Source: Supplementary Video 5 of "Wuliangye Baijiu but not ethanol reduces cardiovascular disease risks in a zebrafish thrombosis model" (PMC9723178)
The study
The authors use arachidonic acid (AA) to induce thrombosis in zebrafish embryos and compare how aspirin, Wuliangye Baijiu (a Chinese distilled liquor) and plain ethanol affect it.

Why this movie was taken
It is the AA-ethanol group in a set of five blood-flow videos (control, AA, AA-aspirin, AA-Wuliangye, AA-ethanol). In this group, embryos were kept in 0.3% (v/v) ethanol from 48 h post-fertilization, then given 30 µM AA for 45 min at 72 h. Red is most likely DsRed in blood cells of Tg(gata1:DsRed) fish; the caption does not name the line. Embryos for flow videos were held in 1% low-melting agarose without anaesthesia. The movie looks like a screen recording: one large image panel, with a strip of file thumbnails (red and green, names starting "AA-") at the right that is not part of the specimen. Those names do not confirm the ethanol treatment; the group comes from the caption and file order. Playback was slowed to 6 frames per second; real frame interval and scale are not given.

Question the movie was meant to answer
How do blood cells move and where are they found in an embryo given ethanol and then AA?

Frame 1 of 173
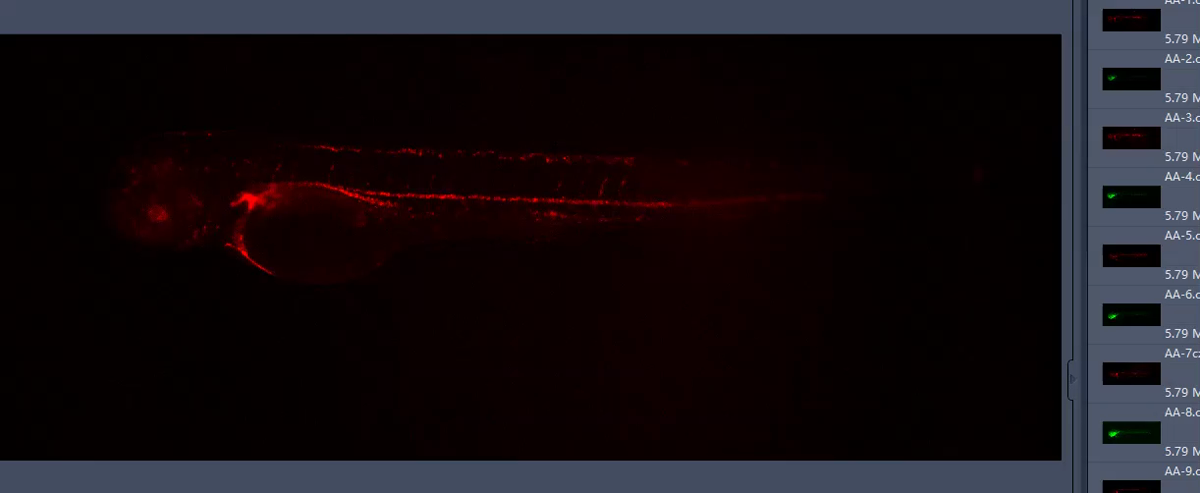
This is the closed circulation of a zebrafish at about 72 h, head to the left, seen through its blood cells, most likely erythrocytes carrying gata1:DsRed. Normally the heart, tucked between head and yolk, pumps these cells through the gill arches into the dorsal aorta. They return through the caudal and cardinal veins, with intersegmental vessels linking the trunk axis to the dorsal longitudinal vessels. The common cardinal vein then carries them across the front of the yolk to the heart.

The experiment loads this circuit with arachidonic acid, which in other work cyclooxygenase and thromboxane synthase turn into thromboxane A2, activating thrombocytes. In AA-treated larvae elsewhere, erythrocytes collect in the caudal vein and become scarce in the heart (PMC7982889, PMC10198549). The question is whether prior ethanol changes that. Thrombocytes and fibrin are not distinguished here, so erythrocyte distribution is an indirect readout.

At this moment the dorsal aorta is a nearly continuous beaded column of erythrocytes. The posterior cardinal vein below it, probably, is full only above the yolk; behind the yolk it breaks into scattered cells. That mismatch suggests little blood is returning from the tail. Erythrocytes also crowd the venous junction around the anterior yolk, but no bright pool marks the heart. No massive tail accumulation is evident, though the tail is dim and out of focus.

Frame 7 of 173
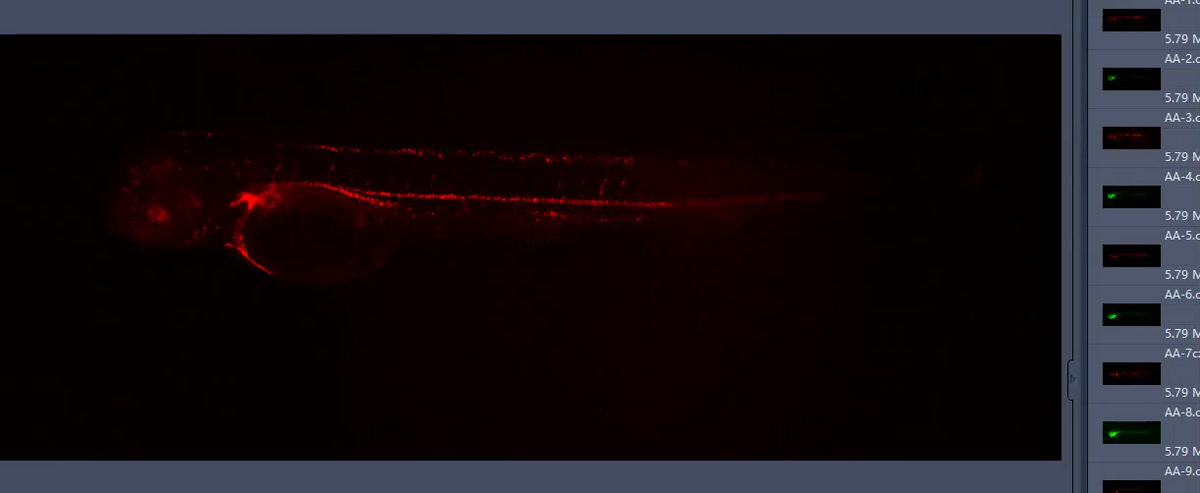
Erythrocytes appear stalled along the trunk. The beaded cells in the dorsal longitudinal vessel keep the same spacing, the cells in the intersegmental vessels stay put, and the beads of the aortic column also hold their places. The crowded aorta is therefore readable after all: a moving column would carry its bright and dark beads along, and these do not shift. In healthy larvae of this age, flow would normally reshuffle such patterns within a fraction of a second. The real frame interval is unknown, and only about one playback frame in three brings a new picture, so six frames sample the circulation very few times.

Small changes among the spots near the gill arches could be a few cells still shifting, but they are close to flicker. The dense venous patch above the yolk keeps its branched outline but is too bright for movement inside it to show.

If the stillness persists, weak cardiac output or downstream obstruction could explain it. Erythrocytes remain spread through the vessels, with no new accumulation in the tail, so a local clot cannot be inferred.

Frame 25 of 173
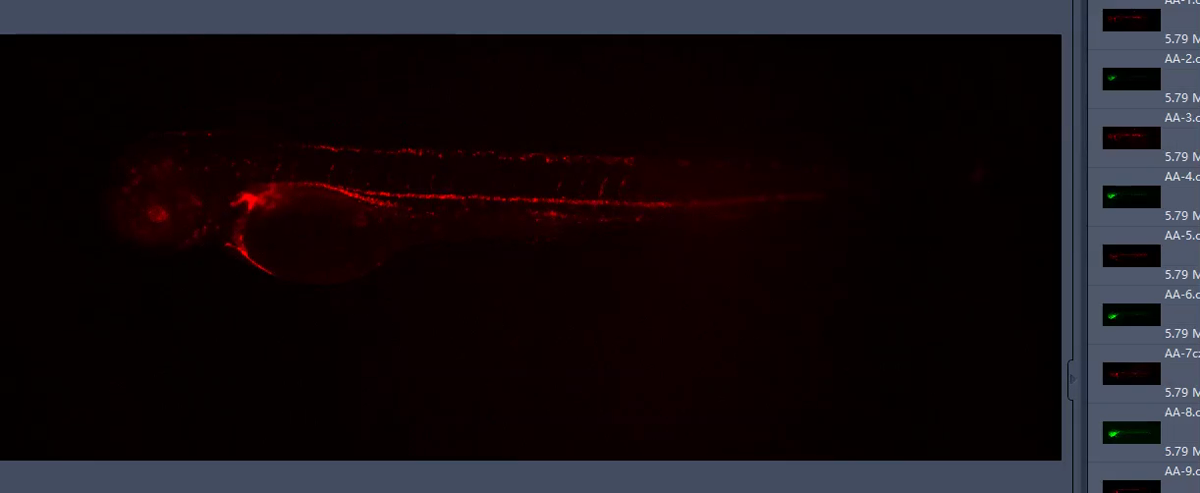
The circulation did not visibly rearrange. Erythrocytes keep their places in the aorta and in the dorsal longitudinal and intersegmental vessels, and the crowded venous junction and common cardinal vein around the front of the yolk keep their outlines. Changes among spots near the gill arches are somewhat larger than in the trunk, but still too small to follow as cells.

The longer stillness strengthens the case for stalled or very slow flow. Regular sampling could hide a heartbeat, but passing erythrocytes would be unlikely to recreate the same irregular spacing each time. The recording does refresh, about every third playback frame, so a single frozen picture is an unlikely explanation; how much real time passes between pictures remains unknown.

Stillness in both the artery and the venous return fits a loss of driving pressure better than one blocked small vessel. Clotting in a major vessel or a weak heart could each cause it, and no pulsing pool of erythrocytes is evident in the heart region to settle which. Nothing here separates AA's effect from ethanol's.

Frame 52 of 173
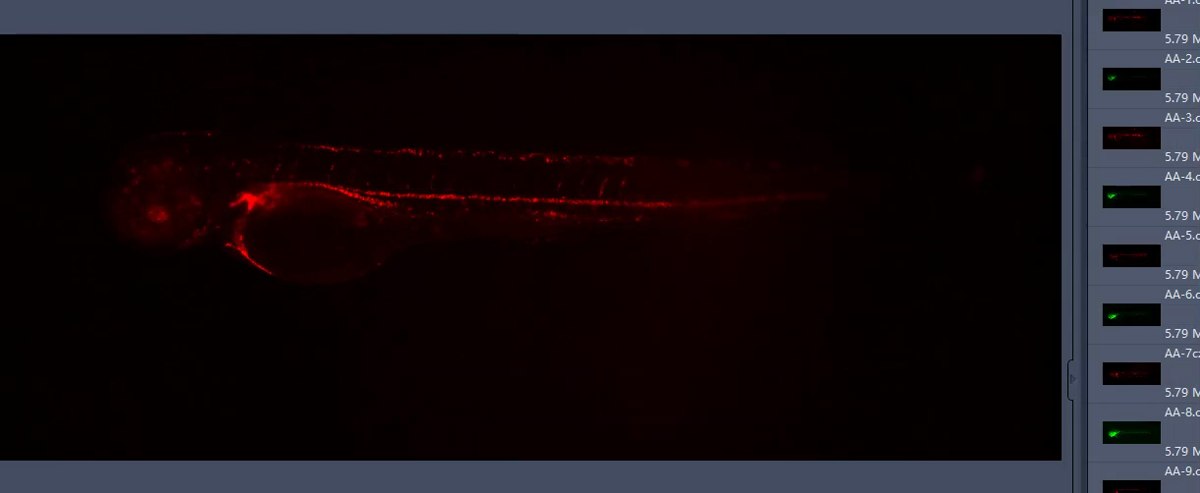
The trunk circulation again shows no redistribution, but the first clear local movement appears near the gill arches. Erythrocytes in the aorta and in the dorsal longitudinal and intersegmental vessels hold their irregular spacing, and the common cardinal vein and the venous junction neither drain away nor build up. At frame 52 one small cluster near the gill arches changes its arrangement abruptly while the trunk beads stay in register. A few cells jostled by a feeble heartbeat, or a small gill or jaw movement, could do this; the frames do not distinguish them.

The lack of build-up elsewhere adds something. If a clot were blocking one outlet while the heart kept delivering cells upstream, the erythrocyte column there should lengthen or become denser. No segment does, so either delivery has nearly stopped or any blockage and packing were complete before this recording. Balanced inflow and outflow is unlikely to hide flow in the aorta, because its individual beads do not shift.

The local change also shows that this is not one repeated picture. The cause of the stall remains open.

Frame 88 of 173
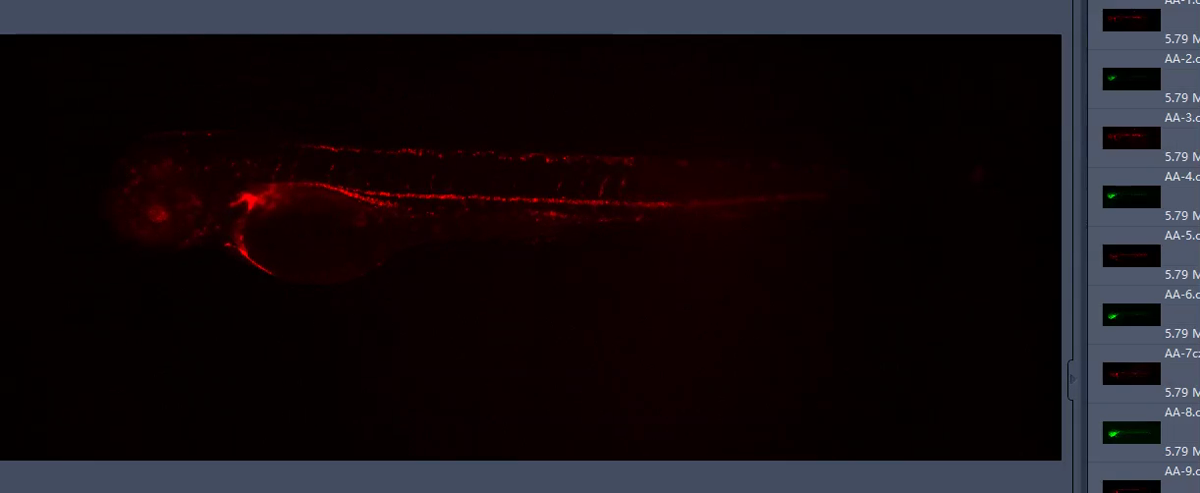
The trunk still shows no net movement, while the edge of the heart region does change slightly. Erythrocytes keep their irregular order in the aorta and in the dorsal longitudinal and intersegmental vessels, and the venous junction and common cardinal vein over the yolk neither fill nor empty. The cluster near the gill arches partly returns to its earlier arrangement and then changes again, which looks more like jostling in place than passing cells. At frame 88 the thin bridge joining the common cardinal vein to the short spur in front of it dims, leaving a narrow gap.

If the heart were beating strongly against a distal blockage, each beat would often rock trapped erythrocytes, most visibly near the heart. The trunk cells do not rock. Only these changes, probably smaller than a cell or two, occur near the probable inflow, so very weak pumping fits better than a vigorous heart behind an isolated trunk clot. The spur change is near the limit of what can be resolved, however, and gill or jaw movement could explain the cluster.

The unanaesthetised embryo shows no visible body twitch, although agarose restrains it. Neither cardiac failure nor thrombosis is established, and ethanol's contribution remains unresolved.

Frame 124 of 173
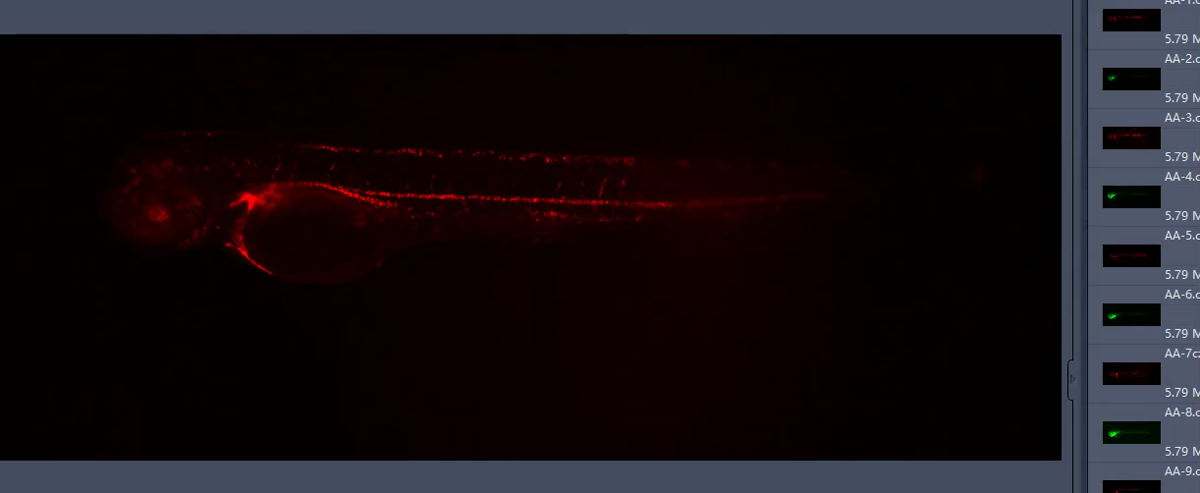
The trunk circulation again shows no visible redistribution, but the spots near the gill arches keep changing. Erythrocytes hold their places in the aorta and in the dorsal longitudinal and intersegmental vessels, and the venous junction and common cardinal vein keep their filling. The gill-arch cluster has rearranged well beyond the changes seen in any trunk vessel, without cells visibly streaming away.

The spur of erythrocytes where the common cardinal vein leaves the yolk, probably close to the heart's inflow, keeps its length and angle overall. Its thin bridge to the vein partly refills, and its tip leans slightly toward the head around frame 113 and returns. A strongly beating atrium would be expected to draw cells from the spur or tug it clearly. This much smaller motion, near the limit of resolution, fits weak pumping at most and is too irregularly sampled to count as a heartbeat.

If pumping is failing, the cause remains a guess. AA lowers flow velocity and heart rate in other larvae (PMC11051058), through clotting or perhaps directly. Ethanol slows the heart in other work, though at 1 to 2% given earlier in development (PMC5004616), above the 0.3% used here.

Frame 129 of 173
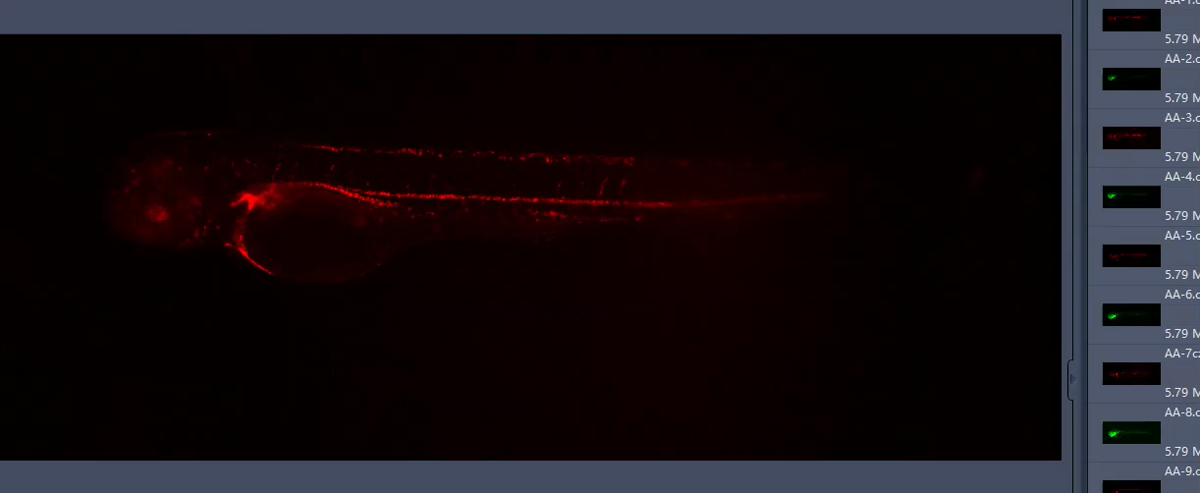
The circulation still shows no net movement of erythrocytes in the trunk. Above the rear of the yolk two strands diverge, probably the dorsal aorta above and the posterior cardinal vein below, and the cells in both keep their beaded pattern. The aorta runs on as a packed column, while the vein behind the yolk holds only scattered cells. Stillness on the arterial and venous sides together fits a circuit-wide loss of driving pressure better than a clot confined to one small vessel, though an obstruction near the heart could do the same.

Erythrocytes in a few intersegmental vessels look fainter, most clearly in one near the front of the trunk and only slightly farther back. The faint signal changes across the whole image at one step, no cells can be followed out, and the connected vessels gain none, so this is a recording change rather than those vessels emptying. The bridge to the spur near the heart's probable inflow had dimmed again just before that step, a small local change that may reflect residual movement there. Whether AA caused a clot, and whether ethanol mattered, stays open.

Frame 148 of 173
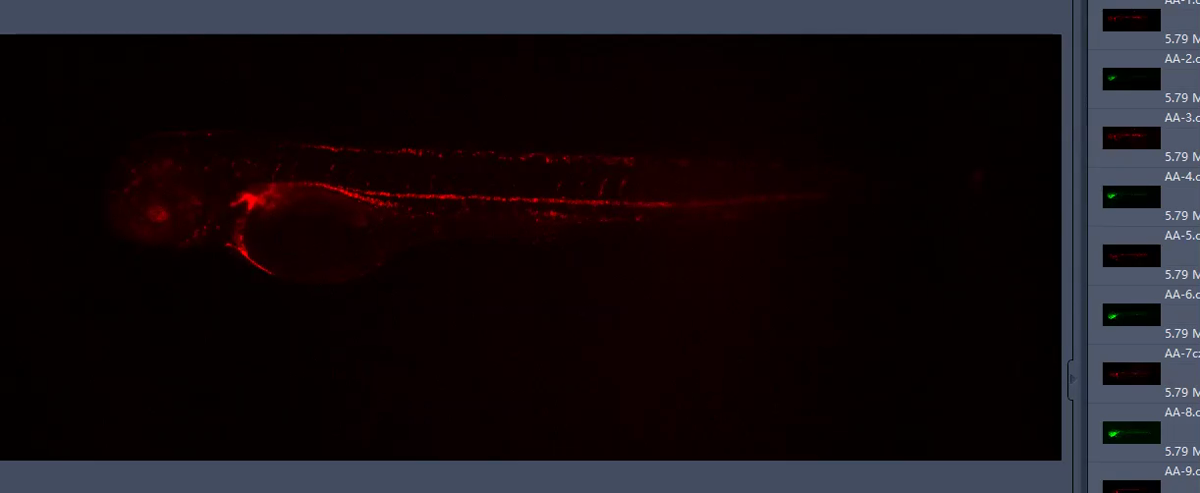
The trunk circulation again shows no net movement, and the tail adds the most useful evidence. The axial erythrocyte column, probably the dorsal aorta and its caudal continuation, tapers into the tail as a dim strand that keeps its length. The fainter patch beneath it, possibly cells in the caudal vein, neither grows nor clears. Cells collecting behind a growing tail clot should thicken or brighten these segments, so none appears to be building up now. A clot completed earlier remains possible, and the tail is too dim and blurred to resolve single cells.

Erythrocytes in the intersegmental vessels stay in the same places at the same reduced brightness. With no further loss and no gain in the vessels they join, the earlier fading still reads as a recording change rather than emptying.

The venous junction holds its shape, and the bridge to the spur near the heart's probable inflow is brighter again. Circuit-wide loss of effective flow still fits best, with at most slight movement remaining near the heart.

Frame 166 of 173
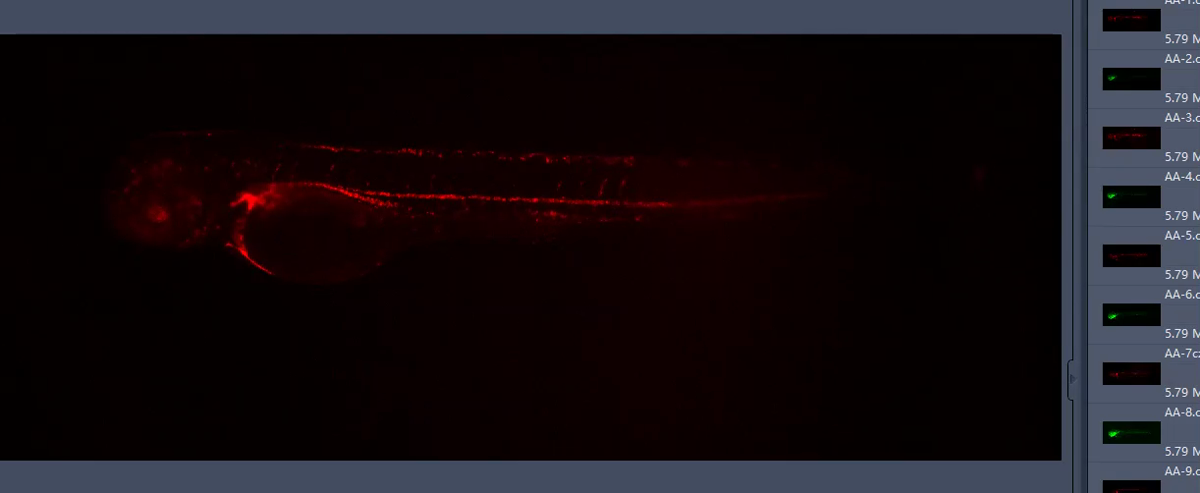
The trunk shows no net movement again: erythrocytes keep their spacing in the aorta and in the dorsal longitudinal and rear intersegmental vessels, and the venous junction and common cardinal vein stay equally full. Only the small cluster near the gill arches rearranges once more. With almost the whole recording seen, no vessel has gained or lost a visible mass of cells, so this movie captures a fixed distribution rather than a clot forming.

The tail needs a cautious reading. The dorsal and ventral vessels change from sharp, beaded cells to a faint blur at nearly the same body level, and the axial column stays sharp only slightly farther back. Separate vessels would be unlikely to clot or empty at one shared level, so the tail is more likely tilting out of focus. Tail erythrocytes may therefore be under-reported, and a settled caudal clot could be missed.

Circuit-wide stasis remains the best biological reading, probably through weak pumping or a central obstruction. The continuing change near the gill arches argues against a frozen recording. Ethanol's effect cannot be judged from this embryo alone.

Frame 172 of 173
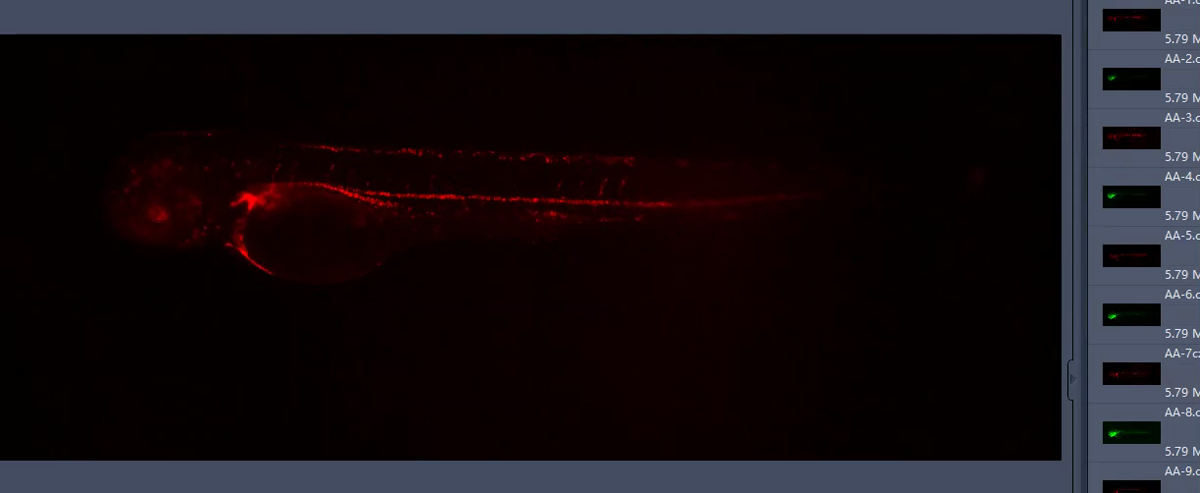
The trunk circulation ends as it began, with no net movement of erythrocytes. Cells in the aorta, rear intersegmental vessels and dorsal longitudinal vessel keep their order, and the venous junction and common cardinal vein neither fill nor drain. The tail's faint axial strand varies only within flicker, and a settled caudal clot could still be hidden in its blur. Small changes continue near the gill arches.

Overall, this embryo retains erythrocytes in a packed but motionless aorta and around the front of the yolk, with few in the posterior cardinal vein behind the yolk and no bright pool in the heart. Companion recordings made in the same way show that such movies can reveal flow: the control's heart fills and empties, and in the AA embryo trunk cells still creep tailward in the aorta and headward in the vein, although its tail is packed and still. Stasis here is therefore probably real and reaches farther forward than in that AA embryo.

Weak pumping or a central obstruction remains the likeliest cause. With one embryo per movie, the comparison offers no sign that ethanol protected this embryo, but cannot show what ethanol does in general.

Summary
In a larva of about 72 h, the heart drives erythrocytes through the gill arches into the dorsal aorta. The cardinal veins return them, and the common cardinal vein carries them over the yolk to the heart. In other work AA is converted to thromboxane A2, which activates thrombocytes, and AA-treated larvae trap erythrocytes in the caudal vein and have fewer in the heart (PMC7982889, PMC10198549).

From frame 1, labelled cells, probably erythrocytes, pack the dorsal aorta, venous junction and common cardinal vein and dot the dorsal and intersegmental vessels. The posterior cardinal vein is full above the yolk but sparse behind it. From frame 1 to 172 the trunk cells kept their irregular spacing; no trunk vessel filled, drained or rocked. Fainter intersegmental signal from frame 129 onward came with an image-wide recording change, so those cells had probably not left. The only clear local changes were near the heart: a cluster by the gill arches rearranged repeatedly (frames 52 and 88 to 124), and the thin bridge between the common cardinal vein and the spur in front of it dimmed around frame 88 and partly recovered.

The whole movie lasts about 29 s at playback speed, with new pictures only about every third frame and real time unknown. Trunk-wide stasis is the best reading, through weak pumping or central obstruction.

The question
The movie answers most of it for this one embryo. The cells sit in the aorta, in dorsal, intersegmental and ventral trunk vessels, and most densely at the venous junction and common cardinal vein (frame 1, unchanged at 172). The tail is too dim and blurred to exclude a settled clot, and the junction is too bright to show movement inside it.

In the trunk they do not visibly move. A frozen recording is unlikely, because the gill-arch cluster changes while the trunk stays fixed. Companion movies recorded the same way do show flow. The control heart pulses, and in the AA embryo trunk cells creep tailward in the aorta and headward in the vein, although its tail is packed and still; the aspirin embryo also has trunk flow with a nearly still tail. This ethanol embryo is thus stiller than the AA one, with no sign of protection. No clot is seen forming, and one embryo per group cannot establish ethanol's effect.

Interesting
First, the aorta is packed while the vein behind the yolk is nearly empty, and the venous junction is crowded with no bright heart pool. Blocked passage through the tail could starve the vein, and failed cardiac filling or an inflow clot could congest the junction. Confidence is moderate for the pattern and low for the cause. Fast imaging of heartbeat alongside labelled thrombocytes and fibrin would separate these.

Second, movement remains near the gill arches but does not reach the trunk. A feeble heartbeat could jostle cells there, but gill or jaw movement could too, and the change at the spur is near the limit of resolution. Confidence is moderate that the gill-arch change is real and low for its source. Timestamped recording at 50 frames per second or more, with tracer beads, would show whether the heart beats and plasma flows. Washing out AA could test reversibility.

Third, some fixed dorsal and ventral spots might be autofluorescent pigment cells, which would stay still even during normal flow. The case for stasis does not rest on them, because the aortic column is equally still and the AA embryo's cells move in that same vessel. Confidence that pigment contributes is low. Unlabelled siblings, or an endothelial reporter showing whether the spots lie inside vessels, would decide.

